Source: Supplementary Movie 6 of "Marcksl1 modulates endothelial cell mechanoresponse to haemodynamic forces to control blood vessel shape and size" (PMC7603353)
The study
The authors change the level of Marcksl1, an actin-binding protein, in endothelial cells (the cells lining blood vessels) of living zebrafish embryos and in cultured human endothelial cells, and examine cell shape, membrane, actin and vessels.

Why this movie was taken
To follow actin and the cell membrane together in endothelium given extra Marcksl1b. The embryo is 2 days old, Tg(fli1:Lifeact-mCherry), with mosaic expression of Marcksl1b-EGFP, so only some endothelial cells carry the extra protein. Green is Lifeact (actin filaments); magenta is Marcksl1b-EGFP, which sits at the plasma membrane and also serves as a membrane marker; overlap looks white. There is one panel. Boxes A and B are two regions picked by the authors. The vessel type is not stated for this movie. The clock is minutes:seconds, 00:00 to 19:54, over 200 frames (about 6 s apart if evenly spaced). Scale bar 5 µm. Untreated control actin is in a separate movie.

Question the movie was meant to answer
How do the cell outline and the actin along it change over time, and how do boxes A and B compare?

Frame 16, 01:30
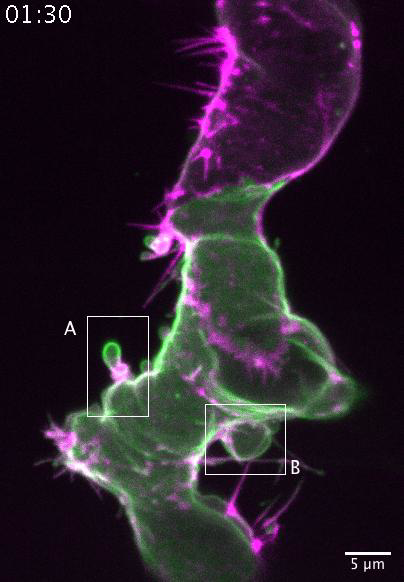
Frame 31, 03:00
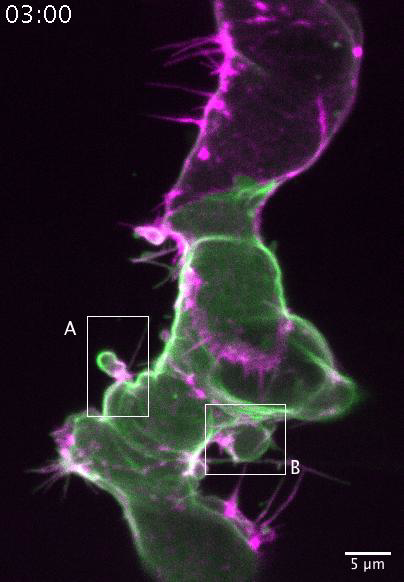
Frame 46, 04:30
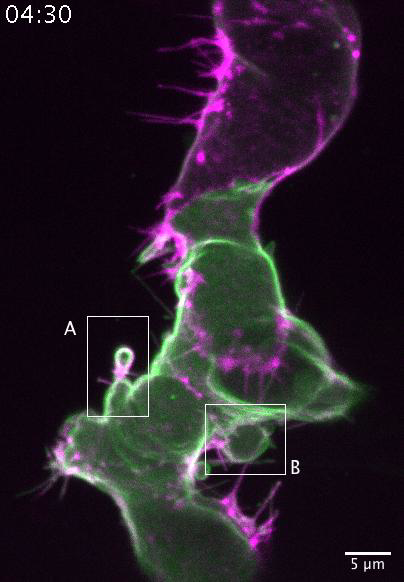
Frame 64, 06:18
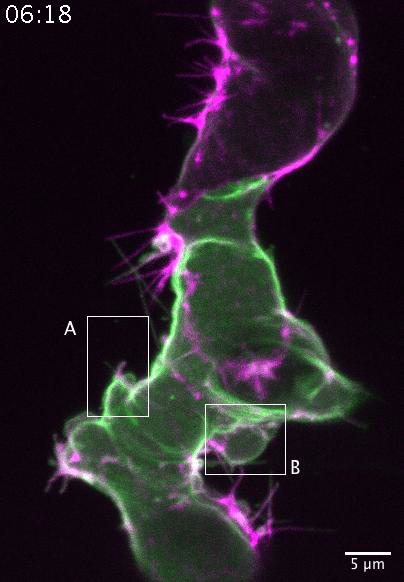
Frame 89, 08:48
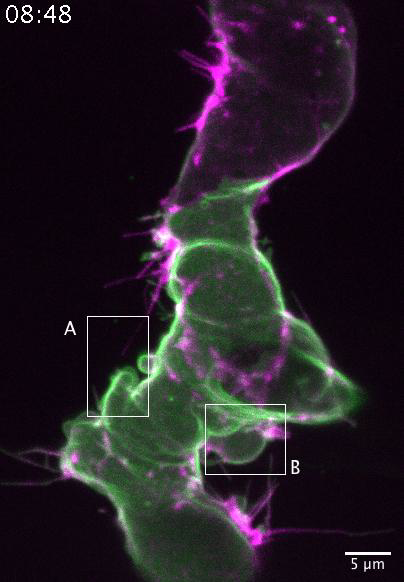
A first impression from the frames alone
Lifeact lines new blebs first and Marcksl1b follows, with a delay that differs between blebs. Seen: new rings at 01:30, 03:24, 07:54, 10:12 and 12:30 are Lifeact-rich and Marcksl1b-poor. Several later carry strong Marcksl1b (04:30, 08:30, 10:48, 13:00), often before most of their narrowing. The neck bleb at 13:36-14:42 keeps a Marcksl1b-poor free edge for about a minute. Established: expanding blebs in many cells begin with little cortical actin and rebuild it later. Inference: a membrane-binding protein that lags behind actin suggests slow entry through the base or recruitment by a maturing cortex. Soluble Lifeact in a small bleb, or a different cell of origin, could also contribute. If Marcksl1b is the membrane marker, its low signal makes early membrane hard to see.

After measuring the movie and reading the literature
Movie colours are swapped; actin follows membrane
New bulges on the vessel wall do turn green first and magenta later, but the movie's colours are the reverse of its legend, so it shows membrane bulging first and actin following, as the paper's Figure 6 reports.

The first reader saw blebs on a Marcksl1b-expressing zebrafish vessel begin as green rings and gain magenta later. Following the legend (green actin, magenta Marcksl1b), it inferred that actin lines a bleb before the membrane protein arrives.

The colour sequence is real. All 8 expansions that I could measure were magenta-poor at the tip: five in box A and three on the neck. Two more show it by eye. In one neck bleb magenta peaks 24-36 s after green, and the bleb collapses. In box A only the last of five expansions is fully overtaken by magenta, and that bleb shrinks; in the others the tip pushes out again. The newborn neck bleb at 594-606 s is nearly equal in both colours, so the order is not visible at every birth. Channel offset, saturation and bleaching do not explain the pattern.

The protein names are wrong way round. Figure 6a,b of the source paper shows these same two blebs with Lifeact alone in grey. Set beside the movie's channels, all 10 Lifeact panels are the movie's magenta channel. The published Lifeact curve follows the magenta rim (r 0.82), not the green (0.17); for the whole bleb the gap is smaller, 0.90 against 0.65. The upper cell, nearly magenta-only, fits a cell with pan-endothelial Lifeact and no mosaic Marcksl1b; in Figures 4a and 5d and Supplementary Figure 8 such neighbours are the Lifeact colour. The only evidence for the first reading is the legend. How the swap arose is inference.

With colours corrected, the biology is what the paper states and plots. Membrane carrying Marcksl1b balloons with little actin; actin gathers at the base, spreads around the dome, and the bleb shrinks; where actin fails to close, the bleb persists. Movies 4 and 7 fit by eye, and the wildtype control shows no such blebs in the frames viewed. A review opened here gives the same order as general.

So the interpretation that Marcksl1b lags actin is not supported; the data show the opposite. What recruits actin and why the delay varies are untested. What remains is a correction for anyone reusing Movie 6, not a finding.

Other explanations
1. First reader's reading (actin first, Marcksl1b recruited late): about 1%. For: the legend. Against: 10 of 10 Lifeact panels, the text, Movie 4.

2. Soluble Lifeact filling a small bleb: about 1%. Against: the early signal is a rim, and it is the Marcksl1b channel.

3. Fig. 6 mislabelled and the movie right: about 2%. Against: the nearly magenta-only upper cell; Figs 4a, 5d and Supp. Fig. 8 agree with Fig. 6; early blebs poor in actin are established.

4. Different cells of origin: possible for some neck blebs, under 5% as the cause of the order. Box A repeats it 5 times on one stalk.

5. Bleaching, offset or saturation: under 1%.

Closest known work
PMC7603353 (source; opened): same blebs, same times, same order once colours are corrected. It does not plot the Marcksl1b channel.

PMC3989058 (bleb review, 2013; opened): a growing bleb 'initially appears devoid of filamentous actin', then a cortex assembles and can drive retraction. Same order; migrating cells rather than vessel wall.

PMC7817837 and PMC4632591 (abstracts only): cortex reassembly in retracting blebs, experiment and model.

PMC2064666: tried, not in the open collection.

Left as new: no biology; only the observation that this movie's colours contradict its legend.

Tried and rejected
- Box A region in checks clipped the dome; its traces and correlations (rim 0.71 against 0.26, whole 0.80 against 0.74) are replaced by a check.
- Fixed regions for the two small blebs (A2, A3) were contaminated by wall and box line: A2 magenta fell while the eye sees it arrive, and A3 was flat. Both stay by-eye only.
- Whole-region means including the vessel wall did not separate the channels.
- First box B crop was misplaced, redone. A smoothed peak in box B did not isolate the spot at frame 1 (124 against 131); not used.
- Bleaching, channel offset, saturation and repeated frames checked and rejected.

